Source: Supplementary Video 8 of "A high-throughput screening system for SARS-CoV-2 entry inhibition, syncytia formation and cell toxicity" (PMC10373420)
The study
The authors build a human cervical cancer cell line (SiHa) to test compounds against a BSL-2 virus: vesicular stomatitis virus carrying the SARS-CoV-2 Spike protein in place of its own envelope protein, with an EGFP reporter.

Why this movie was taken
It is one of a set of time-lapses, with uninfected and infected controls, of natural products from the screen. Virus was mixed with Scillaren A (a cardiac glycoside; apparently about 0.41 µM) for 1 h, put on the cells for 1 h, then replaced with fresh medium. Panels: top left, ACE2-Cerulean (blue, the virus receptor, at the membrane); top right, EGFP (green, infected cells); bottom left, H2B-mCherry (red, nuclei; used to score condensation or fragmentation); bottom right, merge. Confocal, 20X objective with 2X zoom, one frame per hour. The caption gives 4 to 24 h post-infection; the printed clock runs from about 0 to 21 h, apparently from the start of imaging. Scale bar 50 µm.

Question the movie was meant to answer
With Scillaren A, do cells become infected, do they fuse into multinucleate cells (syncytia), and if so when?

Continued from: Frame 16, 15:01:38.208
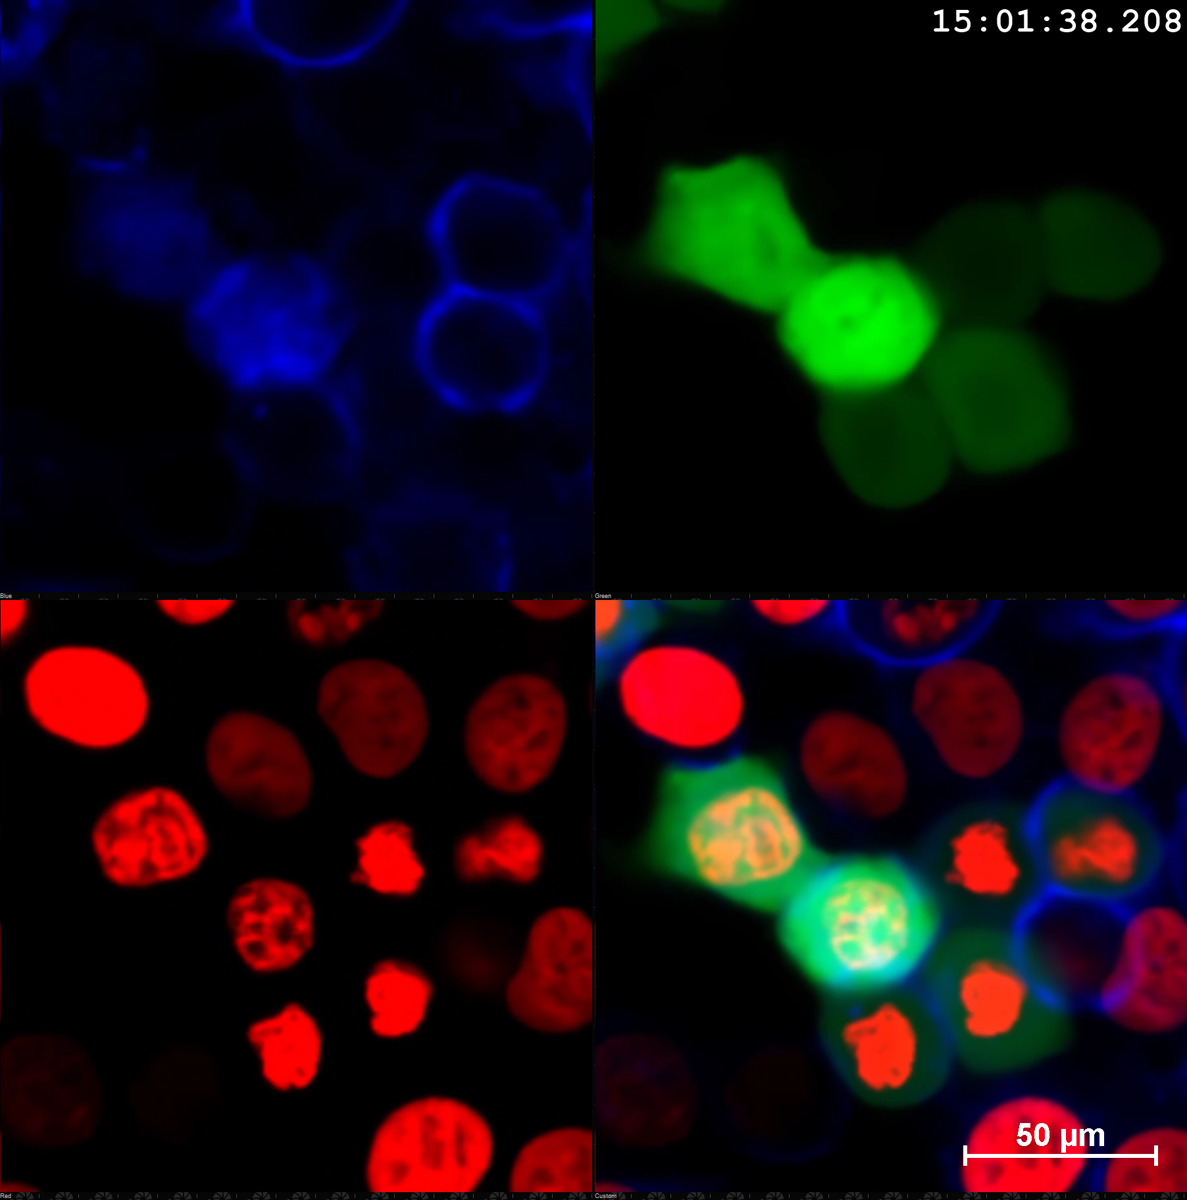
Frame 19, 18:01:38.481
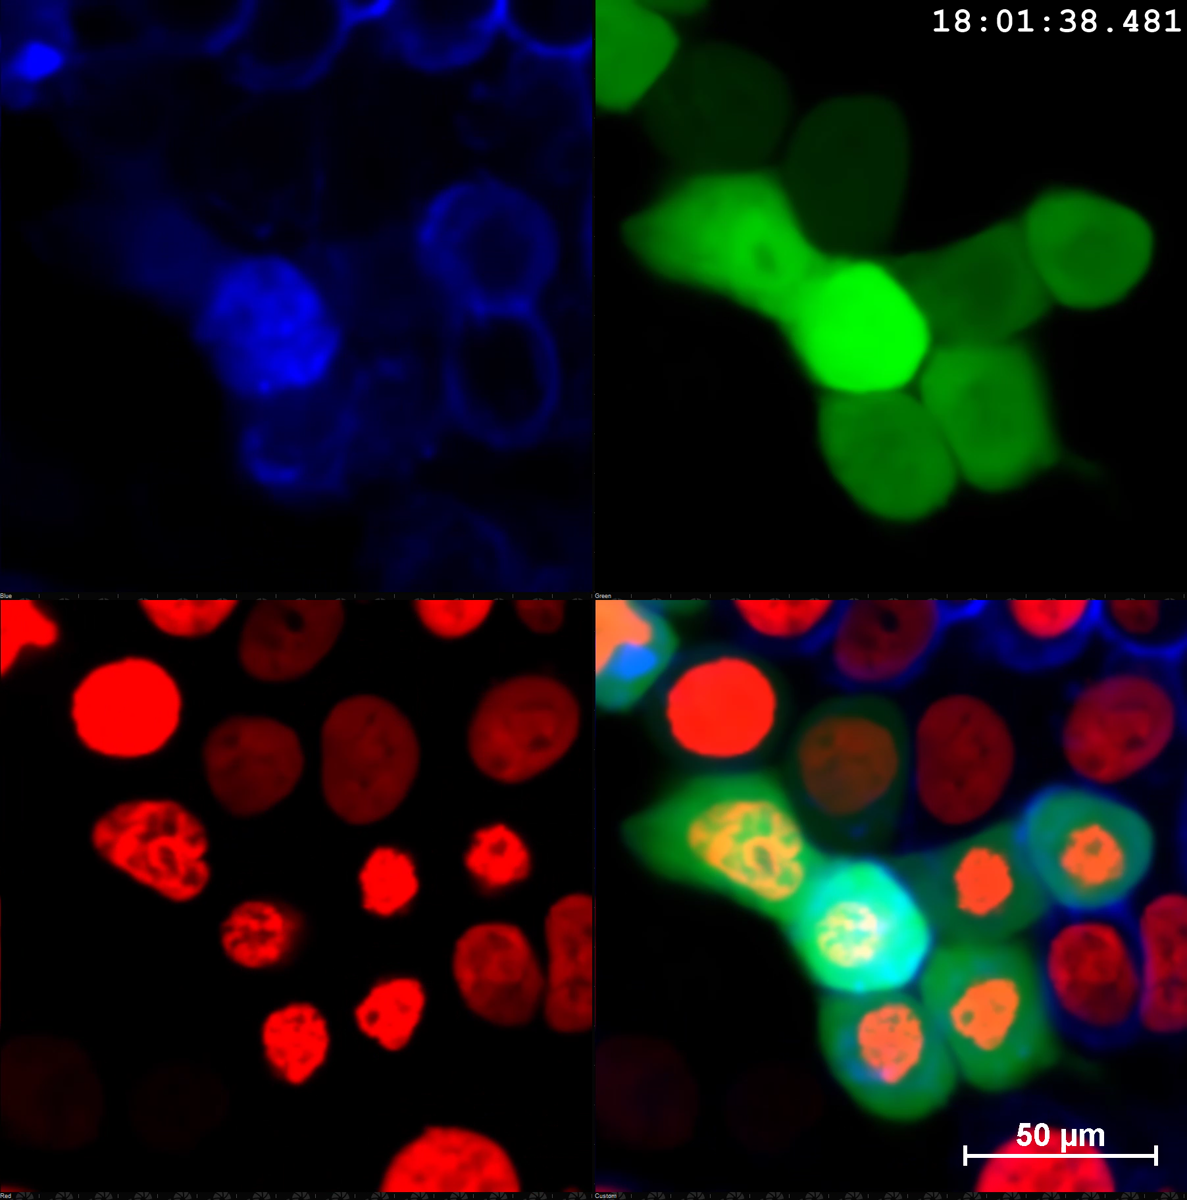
Infection reaches two more cells, still without fusion. Both border the second infected cell and show faint EGFP at clock 17 h, clearer at 18 h (about 22 h post-infection by the caption). Their position and late onset favour local spread, but delayed first infection remains possible. Each has one nucleus and a clear EGFP step at its border. One is the cell whose nucleus grew bright and smooth from 4 h: that nucleus stayed whole and never divided, so it was not entering mitosis. The other is probably a daughter of the 11 h division, so it rebuilt a smooth nucleus before readily visible viral expression.

The four cells with clumped chromatin brighten, yet their chromatin stays compact, with rounder masses and small gaps rather than reformed nuclei. Interior ACE2 signal rises in them too, but in proportion to EGFP and even over chromatin, so bleed-through probably contributes. Two EGFP-negative cells at the field edge go from clumped chromatin to smooth nuclei within an hour, one between 15 and 16 h and one between 17 and 18 h, probably completing mitosis. Failure to decondense is therefore not universal under the drug.

The first infected nucleus shrinks and the second is deeply indented at 18 h, without clear fragmentation; an indentation in one frame may be only a passing change of shape.

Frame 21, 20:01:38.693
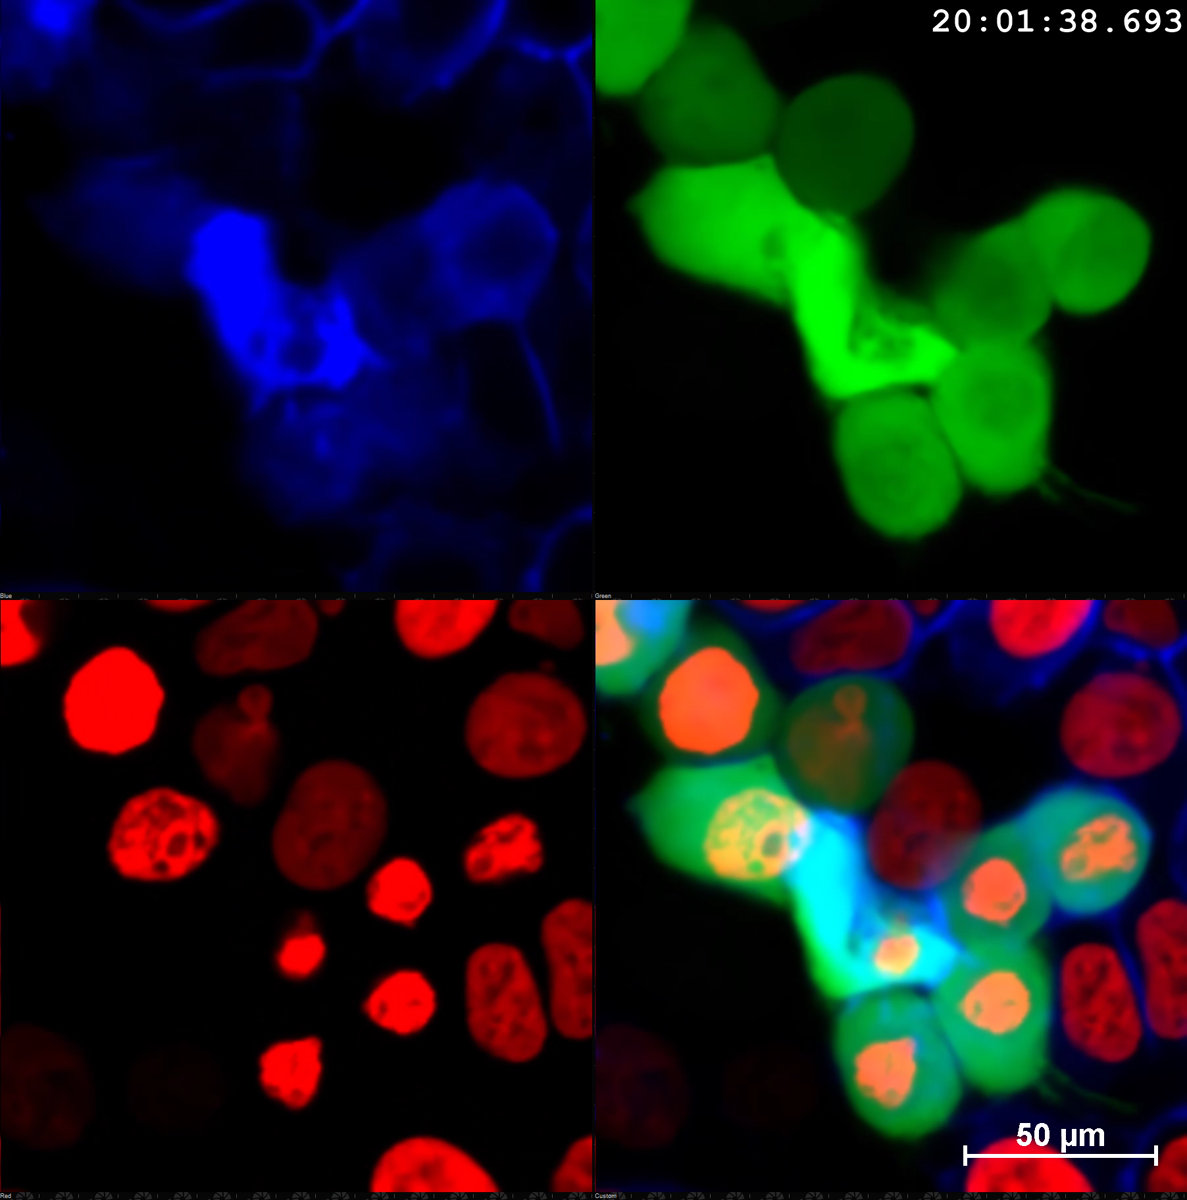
The first infected cell is now probably dying, without having fused. By clock 19 h it has shrunk and turned angular, with dark, vacuole-like gaps in its EGFP, and its chromatin has collapsed into a dense mass with a ragged tail. By 20 h, about 24 h post-infection by the caption, it is bent and the main mass is a small compact ball. This pyknosis with EGFP still retained suggests apoptosis-like death rather than lysis so far. Its ACE2 signal brightens sharply, perhaps concentrated by shrinkage, though bleed-through could add. Other neighbours without clear EGFP keep intact nuclei, so infection is a likelier cause than drug toxicity alone.

One of those neighbours, the smooth daughter of the 11 h division that had no EGFP at 19 h, moves its nucleus about 15 µm in the last hour, into the hollow of the bent dying cell. The second infected nucleus is oval again at 20 h, with its coarse network intact.

The two newest infected cells brighten, and the probable daughter's nucleus indents, then shows a small bud, possibly early damage. The four clumped masses remain condensed. EGFP steps between neighbours persist, and no cell gathers several nuclei.

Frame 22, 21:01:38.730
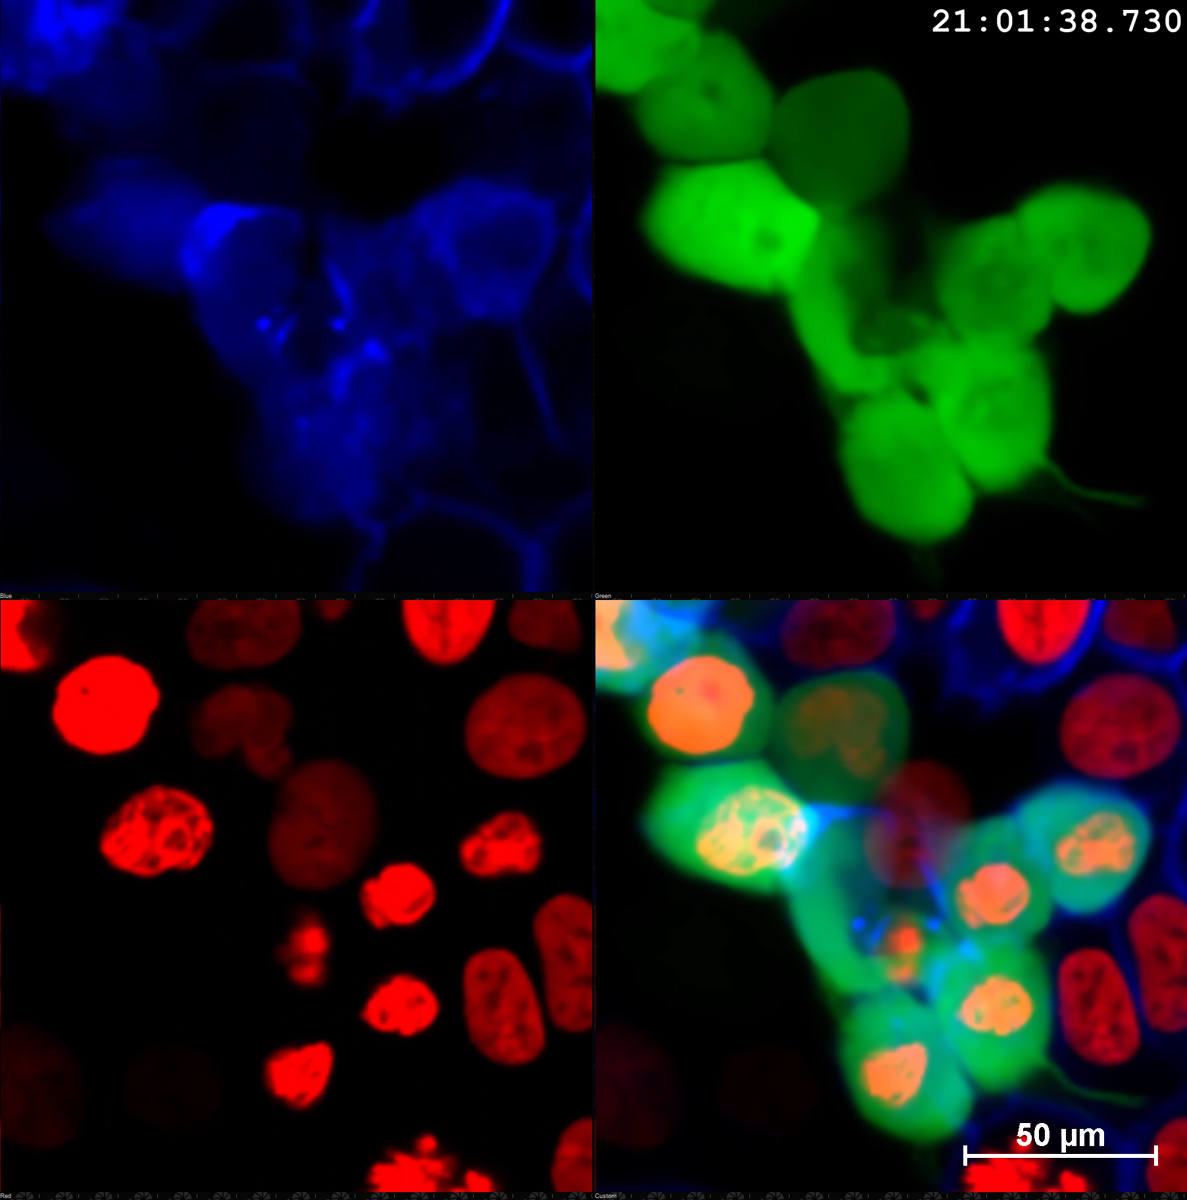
The first infected cell has gone on to lose its contents, probably through a failing plasma membrane after the apoptosis-like collapse. Within one hour its EGFP falls from the brightest in the cluster to about the level of the two cells below, its ACE2 signal drops to scattered fragments and a cap against the second infected cell, and its dense chromatin ball becomes two fainter, blurred lobes. Late fusion with the two cells below is an alternative, because their EGFP borders with it become less distinct. However, they gain no more EGFP than in earlier hours, as they should if its bright contents had poured into them, and their chromatin masses stay separate.

The smooth daughter nucleus that moved in now lies over the collapsing cell, with dim EGFP across it: overlap or blur, first viral expression or uptake could explain this. The probable infected daughter's bud is gone and its nucleus is now bent and lobed, so the bud was not lasting fragmentation. The bright nucleus that was indented at the start, at the field edge and still EGFP-negative, breaks into ragged clumps inside a clear ACE2 rim, probably entering mitosis, though fragmentation is possible.

With Scillaren A, cells here become infected and one appears to die, with no clear syncytium by the end; the untreated infected movie has a syncytium by 8 h, but one field of each cannot measure inhibition.

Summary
VSV carrying Spike enters cells through ACE2, and its polymerase then drives EGFP expression. Scillaren A inhibits the Na+/K+-ATPase and could reduce entry or later protein synthesis. Drug exposure may have ended when the medium was replaced, so the late hours may show recovery.

Infection nevertheless became visible in one cell between clock 1 and 3 h, in its neighbour at 8–9 h, and in four cells with clumped chromatin by 12–15 h. A field-edge cell was positive by 13 h, and two more neighbours by 17–18 h. Proximity and delay suggest local spread, but delayed first infections remain possible.

Infected cells mostly kept their EGFP borders. The four clumped chromatin masses had not re-formed smooth nuclei by 21 h, 11–13 h after separation, whereas several EGFP-negative cells, including the one dividing at 11 h, had smooth nuclei within about an hour. The first infected cell's chromatin collapsed by 19–20 h, and by 21 h it had lost much of its EGFP, probably through death. Many EGFP-negative nuclei stayed intact.

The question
The movie answers partly. Cells clearly become infected: EGFP is clear in one cell at clock 3 h (about 7 h post-infection by the caption), and at least nine cells are positive by 18 h.

I saw no clear syncytium. Persistent EGFP steps and one chromatin mass per cell argue against fusion, best shown at 12 and 18 h. The first two positive cells touch for about 11 h without sharing EGFP. At 21 h, borders around the collapsed first cell are less distinct, but the cells below it gain no extra EGFP, so death explains this better than fusion.

The controls sharpen this. The untreated infected movie forms a syncytium by clock 8 h, with at least four nuclei by 10 h; the uninfected one shows neither EGFP nor fusion. The contrast fits reduced fusion under Scillaren A, but one small field of each cannot establish it, and infection was clearly not prevented.

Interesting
1. Some cells fail to decondense chromatin after division. The four masses stay compact to 21 h, and the clumping precedes visible EGFP. Infection is one candidate: VSV matrix protein binds Rae1 and Nup98 (PMC3460625). The drug is another: under proscillaridin, a related glycoside, two daughters with almost no EGFP stay clumped from 7 to 21 h. In the untreated infected movie, an EGFP-positive pair rebuilt nuclei within about an hour of separating. Persistence is certain, the cause is open. Test with minute-scale imaging, lamin and phospho-histone H3 markers, a matrix-mutant virus and drug alone.

2. Infected cells gain ACE2-Cerulean signal inside, seen at 6, 12 and 18 h. Spike made in the same cell can send ACE2 to lysosomes in other work (PMC10816870). Here, however, the signal tracks EGFP closely, even over the nucleus, so bleed-through or blur probably explains much of it. Confidence is low. Test with surface ACE2 staining, single-colour controls, and EGFP-virus lacking Spike but carrying VSV G.

3. One infected cell extends a thin EGFP-filled process, faint at 17 h and branched, about 25–30 µm long, by 21 h. It could be a retraction fibre or a virus-induced protrusion; any role in spread is a guess. Test with actin and Spike labels, faster z-stacks, and an actin inhibitor.

